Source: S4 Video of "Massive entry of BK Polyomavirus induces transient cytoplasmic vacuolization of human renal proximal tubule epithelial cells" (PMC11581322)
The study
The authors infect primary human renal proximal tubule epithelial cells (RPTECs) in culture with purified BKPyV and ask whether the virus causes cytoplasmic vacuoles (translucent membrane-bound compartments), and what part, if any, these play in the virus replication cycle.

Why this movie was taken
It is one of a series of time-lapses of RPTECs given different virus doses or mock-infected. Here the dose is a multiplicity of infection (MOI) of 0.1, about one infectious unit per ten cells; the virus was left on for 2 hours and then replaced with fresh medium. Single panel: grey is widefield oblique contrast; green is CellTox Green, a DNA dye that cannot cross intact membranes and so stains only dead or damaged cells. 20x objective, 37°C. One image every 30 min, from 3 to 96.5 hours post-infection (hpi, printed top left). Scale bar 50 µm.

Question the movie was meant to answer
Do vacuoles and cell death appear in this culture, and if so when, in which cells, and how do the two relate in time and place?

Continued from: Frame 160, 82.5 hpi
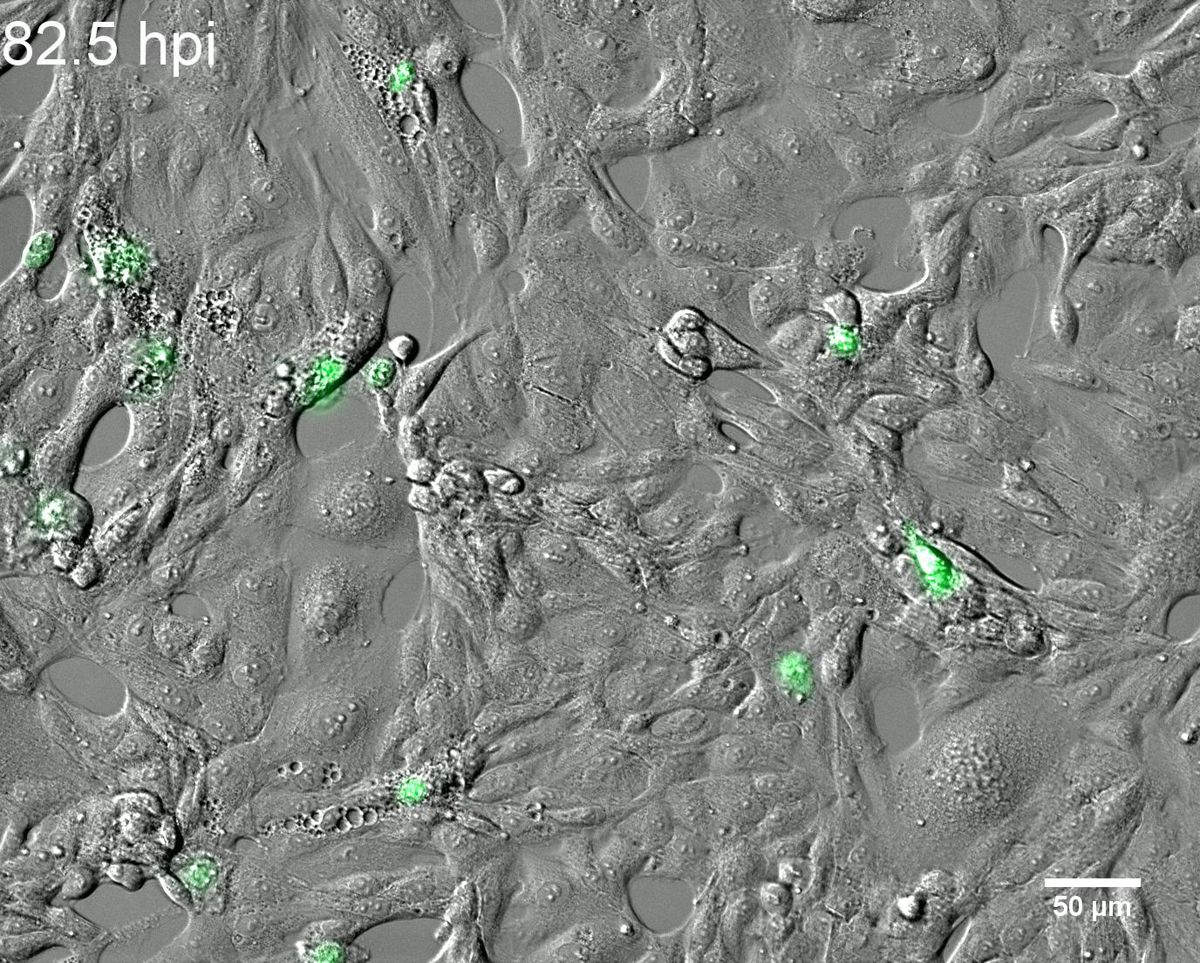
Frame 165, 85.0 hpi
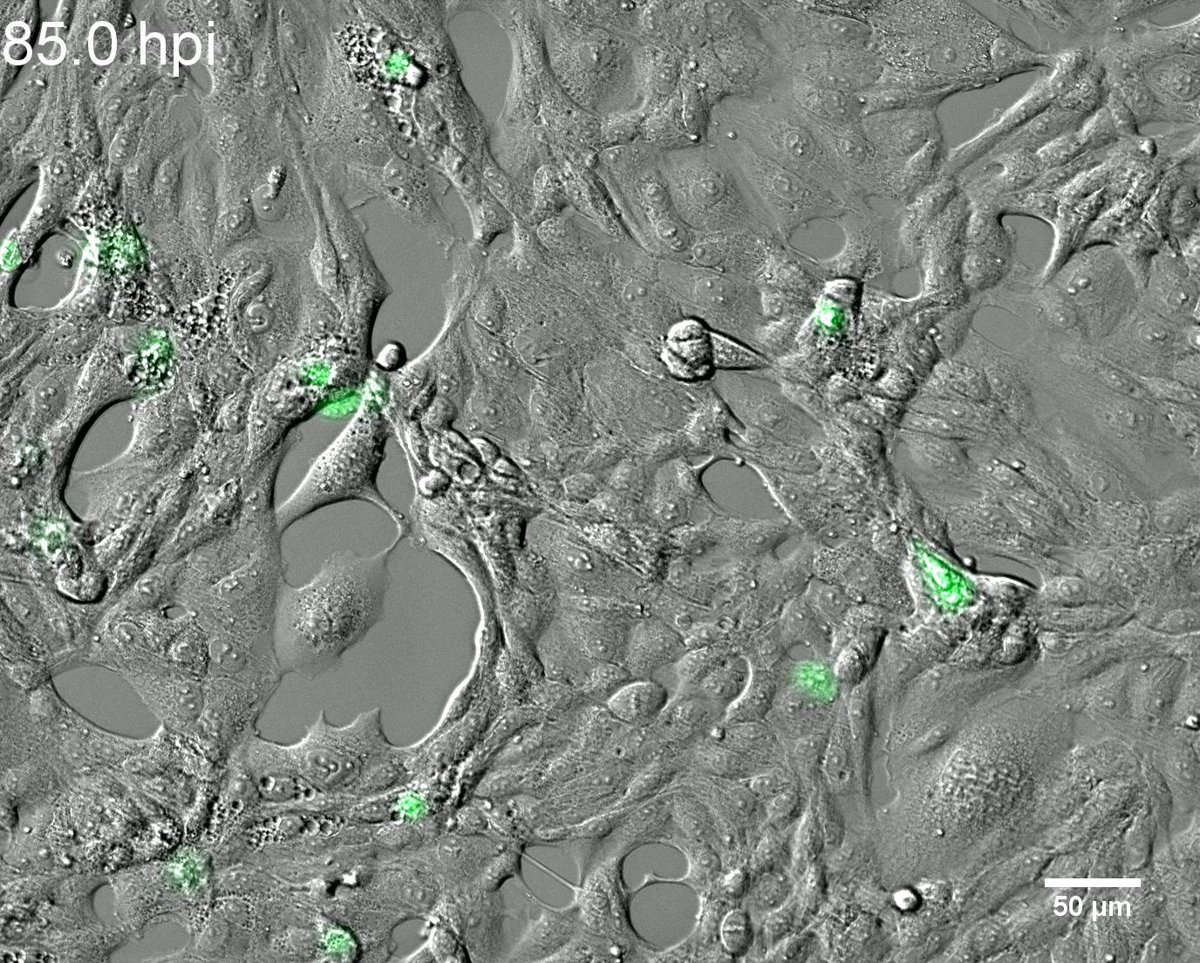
The epithelium loses cohesion below the first focus, through contraction and not through new lysis. Two large, finely granular cells thin and separate from about 83.5 hpi. A hole appears between them by 84, and by 85 the upper cell has narrowed to a taut, anchored shape while the lower is nearly an island. Both exclude CellTox, so their membranes are intact. The thick concave rim suggests actomyosin tension in the border cells exceeding adhesion. Nearby deaths may have weakened contacts, but similar gaps opened before any virus-linked damage.

No clearly new corpse appears, so the burst of ruptures pauses. The extra signal beside the gap comes from one corpse dividing into two pieces, next to its small companion.

Vacuolation does reach a new place: translucent compartments gather just below the central corpse from about 84 hpi and form a distinct CellTox-negative patch by 85, seven to eight hours after that rupture. A halo can therefore lag well behind a death. The coarsely vacuolated cell in the first focus still excludes the dye. The row of large vacuoles at the lower site becomes sparser by 85 hpi, again hinting at resolution, though folding could hide them. The lower-left bunch flattens, fitting reversible contraction.

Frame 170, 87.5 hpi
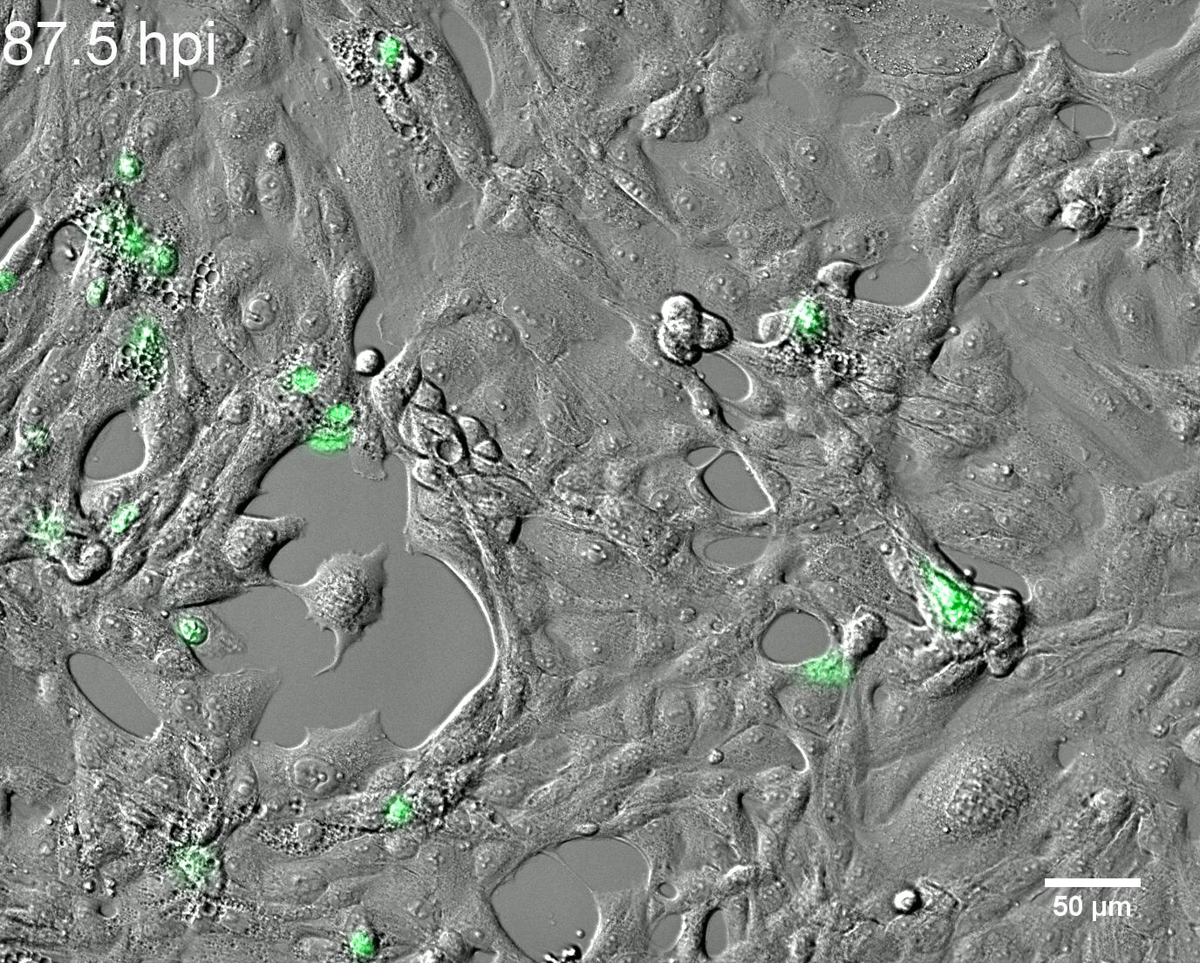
Membrane rupture resumes, mostly in and around the vacuolated first focus. One compact body labels above it by 85.5 hpi, another at its lower end by about 87, and two more by 87.5: one within the focus and one at the left rim of the large gap. The first could have drifted in. The clustering fits locally released virus or secondary injury, but the coarsely vacuolated cell still excludes CellTox, so heavy vacuolation remains a poor predictor of immediate lysis.

The taut cell at the gap loses its upper anchorage and recoils into a rounded form between 85.5 and 86 hpi. This supports tension exceeding adhesion. It stays CellTox-negative and partly respreads, while the island cell sends out processes and reconnects with neighbours. Thin lamellae largely cover the gap above, so repair continues.

The new vacuole patch below the central corpse widens and coarsens from 85 to 87.5 hpi, still CellTox-negative, with a few compartments clearly larger by 87; fusion or fluid influx would both fit. The lower-site vacuoles remain evident, weakening my suggestion that they were resolving there.

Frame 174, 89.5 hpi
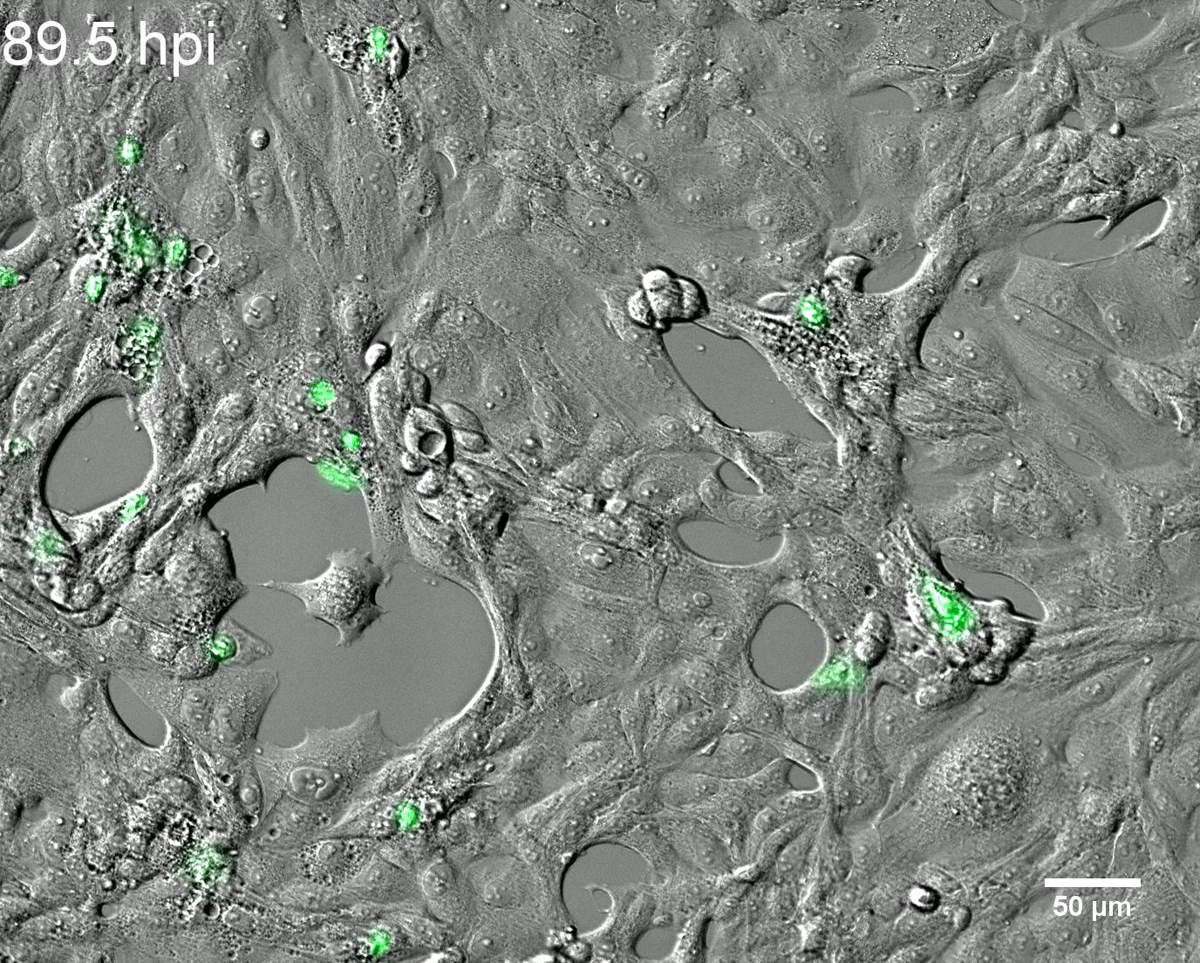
Vacuolation is consolidating beside existing corpses, while membrane rupture pauses again. Below the central corpse, the patch that formed by 85 hpi widens into densely packed translucent compartments by 88.5–89.5 hpi, still CellTox-negative. The slow build-up over about five hours fits continued uptake of released virus or debris by neighbours, though vacuolated cells could also have gathered there.

These cells remain mechanically active. A finely vacuolated cell beside the paired corpses at the large gap advances along its rim from about 88.5 hpi, reaching toward the opposite side by 89.5, so vacuolation does not stop migration. In the first focus, large vacuoles gather from a loose chain into a cluster without CellTox entry.

Tension still outpaces adhesion locally: a rim cell withdraws its protrusion and bulges by 89 hpi, and two gaps beside the central focus merge. The lower gap meanwhile shrinks, so repair continues.

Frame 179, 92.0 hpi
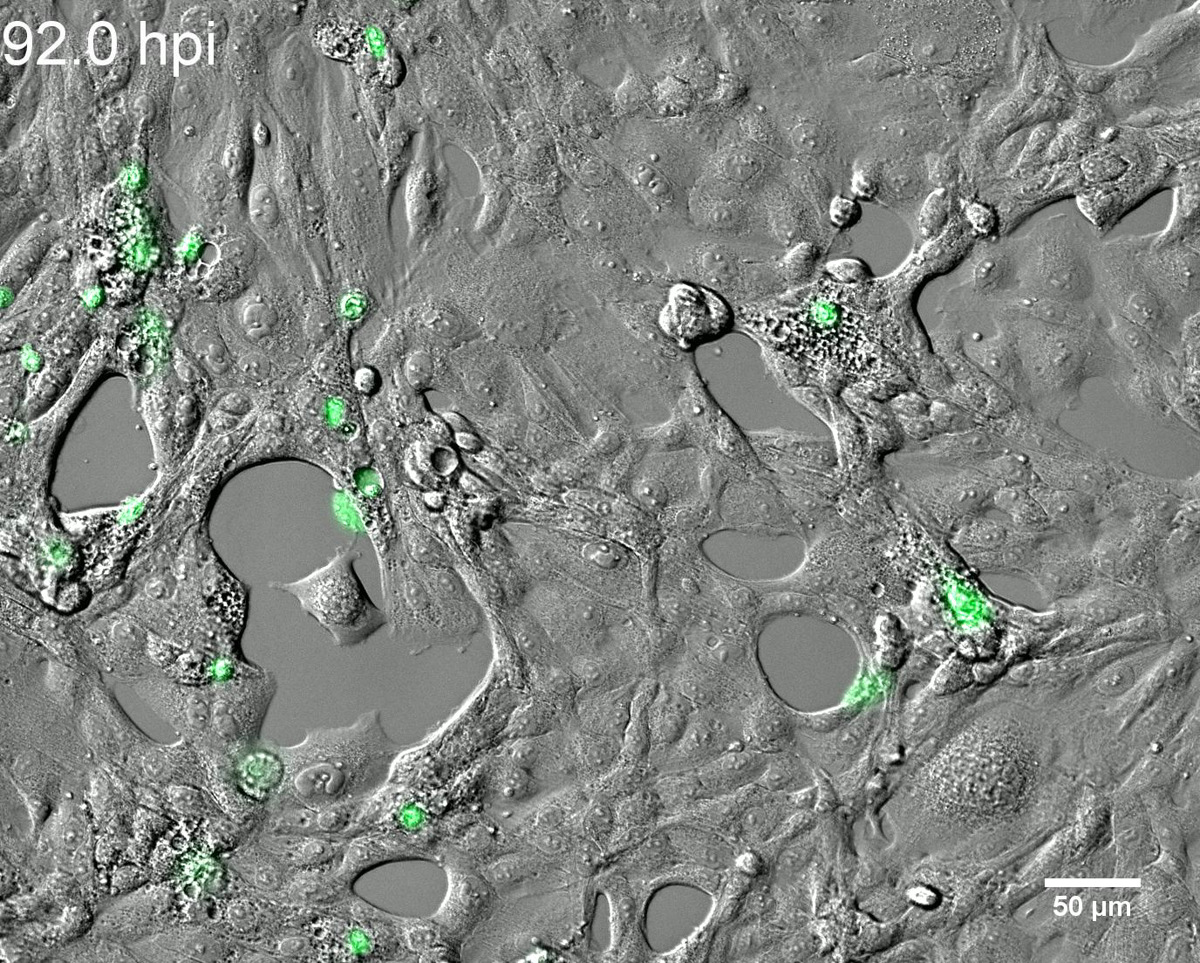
Vacuolation is spreading through living cells beside recent deaths, and membrane rupture resumes at a modest pace. A cell at the left rim of the large gap, already pitted at 89.5 hpi, becomes packed with translucent compartments by about 91 while excluding CellTox. It borders the corpse labelled at 87.5, so this halo takes only about three hours, like the first focus. Around the central corpse, the delayed patch widens into a heavily vacuolated but still anchored cell. Such different lags could reflect released virus dose or the neighbours' prior infection, neither visible here.

Above the paired corpses, a rough, elongated cell labels and rounds by 90.5 hpi, without first becoming packed with vacuoles. At the left margin of the first focus, a faint angular signal appears by 91 and compacts by 92, fitting collapse after rupture. The blurred CellTox-positive sphere at lower left arrives only at 92 and may be a floating corpse.

Lamellae from the right reach the island cell, so repair persists, although another gap opens at the far right.

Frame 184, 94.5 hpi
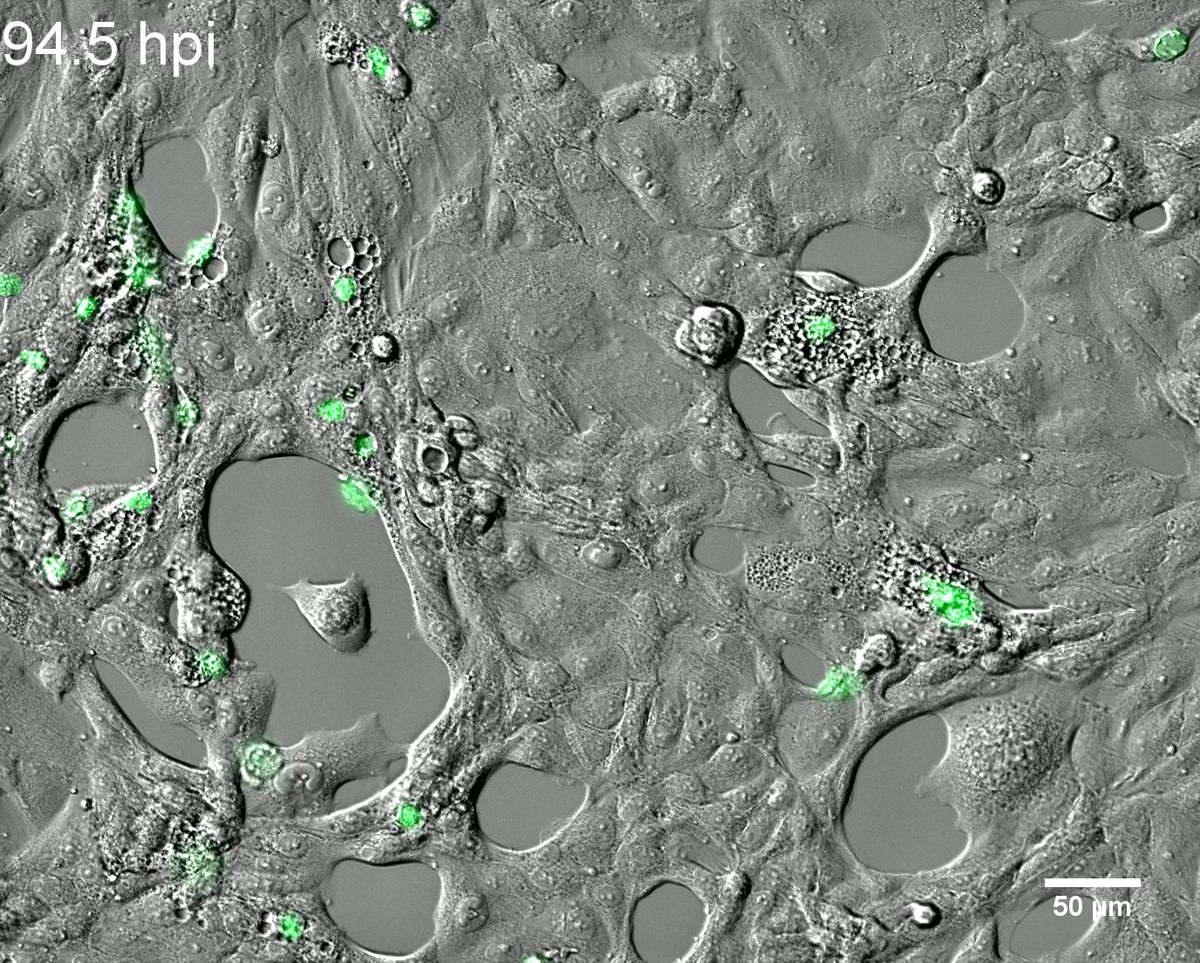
Vacuolation is spreading into further living cells, at very different lags from nearby deaths. Around the rough, elongated cell that ruptured by 90.5 hpi, fine pits appear at 93 hpi and become large, closely packed translucent compartments by 94–94.5. This three-hour lag repeats the first focus; the rapid coarsening suggests vacuole fusion plus fluid influx, and most of these compartments lie in CellTox-negative cytoplasm. A flat cell beside the large lobed corpse, probably the old giant, becomes foamy from about 93.5 hpi, over 30 hours after that rupture. A neighbour's own infection or a later virus release could explain this better than the giant's lysis.

New membrane ruptures appear at the left gap's lower rim by about 92.5 hpi and its right rim by 94. Another CellTox-positive body at upper right by 94.5 may have died there or drifted in.

Cohesion also fails without lysis: rounded gaps open beside the first focus and a large granular cell, the island cell loses its contacts, and the vacuolated rim cell thickens while excluding dye. Central gaps shrink, so repair persists.

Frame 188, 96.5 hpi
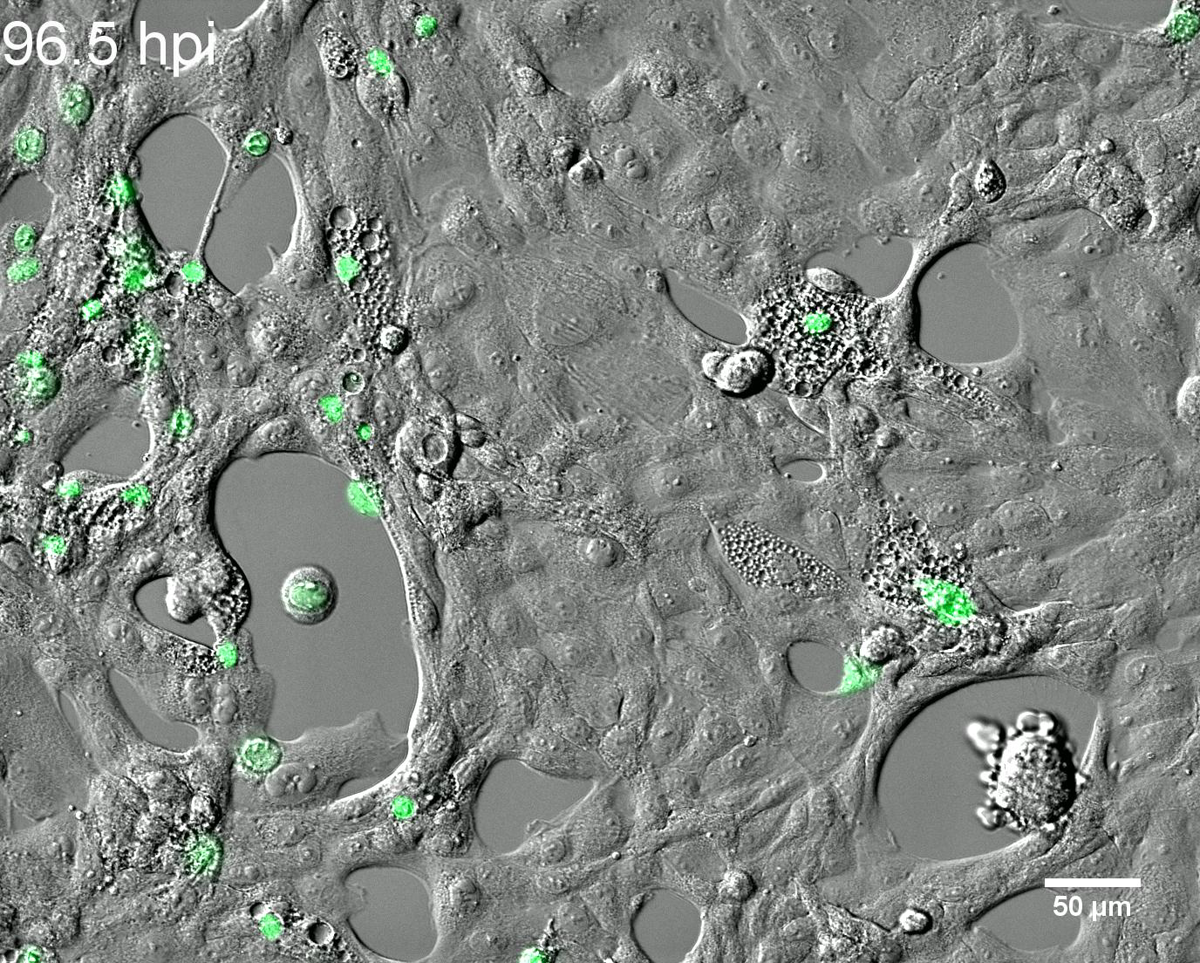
Death now accelerates through the left side, often in cells not packed with large vacuoles. The unvacuolated island cell shortens by 96 hpi, rounds up and labels with CellTox by 96.5, so loss of adhesion comes just before rupture. One nucleus near the left edge and one beside the upper gap label by 95 hpi, and others in the upper left follow by 95.5–96. The large granular cell at lower right, probably the giant that gained and lost vacuoles at 54–58 hpi, collapses between 96 and 96.5 hpi into a blebbing mass that still excludes the dye: contraction probably drives membrane off the cortex, as in apoptosis or early lysis. It outlived its vacuoles by more than a day and a half.

Meanwhile, the foamy cell near the giant corpse elongates with its tightly packed vacuoles and stays CellTox-negative, as do vacuoles extending below an older corpse in the first focus.

Overall, vacuoles were first packed in one cell at about 48 hpi, just before the first late deaths, and became conspicuous from about 52.5 hpi, mostly beside corpses. The mock culture shows no packed vacuoles and only about five CellTox bodies at the end. This fits high local exposure to released virus, with vacuoles tolerated for hours and not required for lysis. Proving it needs infection markers.

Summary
Proximal tubule cells combine vigorous endocytosis with migration and division, so the culture keeps growing and repairing while BKPyV probably replicates in a minority. From 3 to about 47 hpi, sparse cells become a dense, restless layer with few corpses and no vacuoles beyond those of mock cells. One cell carries packed small vacuoles by 48 hpi, and two neighbouring cells rupture at 49.5–51 hpi, when a first replication round could end. From 52.5 hpi, living cells around them fill with translucent vacuoles, which coarsen, probably by fusion and fluid influx. Further foci appear near corpses at about 70, 78 and 85 hpi, and new ones form after 90 hpi. CellTox-positive bodies rise from two at 52 hpi to about 33 at 96.5 hpi, mostly on the left, against about five in the mock field. Vacuolated cells keep moving and exclude the dye for hours. The simplest model is that lysis releases virus and neighbours' endolysosomes swell after heavy uptake, as released progeny does in SV40-infected monkey cells (PMC4807364). Neither virus nor vacuole identity is visible here.

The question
Largely. Timing and place are clear: at 52 hpi there are two deaths with fine vacuoles beside the first; at 71 hpi packed vacuoles surround corpses in the first focus and at a second site; by 87.5 and 96.5 hpi the foci have multiplied and widened. Conspicuous vacuolation therefore mostly follows late deaths and arises in living cells beside corpses, including one whose neighbour was seen to die only two hours earlier. The link is loose: one cell was vacuolated before the first visible rupture, a giant far from any visible corpse vacuolated at 54 hpi, lags range from about 2 to over 30 hours, and some cells die without visibly filling with large vacuoles. Companion movies help. Mock cells show no packed vacuoles and few deaths; at MOI 200 vacuoles come within hours of inoculation. At MOI 0.1 from 52 to 82 hpi, vacuole-like texture roughly doubles without neutralizing antibody but stays low with it, and CellTox bodies at the end are about 19 against 9. That supports extracellular virus as a trigger, from one field each. The movie cannot show which cells are infected or exclude some debris uptake and drifting corpses.

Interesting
1. Vacuoles can disappear without CellTox entry. A giant cell gains a cluster at 54 hpi, merges it into a few large vacuoles by 57 and loses nearly all by 58; a coarsely vacuolated cell in the first focus empties between 72.5 and 80 hpi. Vacuolation is probably partly reversible. Moderate confidence; the route, emptying outward or shrinking, is unknown. Test: confocal tracking of LAMP1 and a fluid-phase dye, with virus washout or neutralizing antibody.

2. The foamy cell at 96.5 hpi has small, uniform, tightly packed vacuoles, unlike the coarse, unequal ones around the central corpse. These could be stages of one process or different compartments. The difference is clear, its meaning uncertain. Test: live endosome, lysosome and ER markers, then electron microscopy of the same cells.

3. Some cells contract or round up before rupture. The giant that lyses at 61.5 hpi traces back to the cell that domed at 43 hpi, the island cell rounds up by 96.5 hpi, and the former vacuolated giant blebs while still excluding dye. Contraction and loss of adhesion may be early steps in a death route separate from vacuolation. Moderate confidence in the order, low in the cause, because mock cells also bunch. Test: caspase and large T reporters, with caspase or ROCK inhibitors.

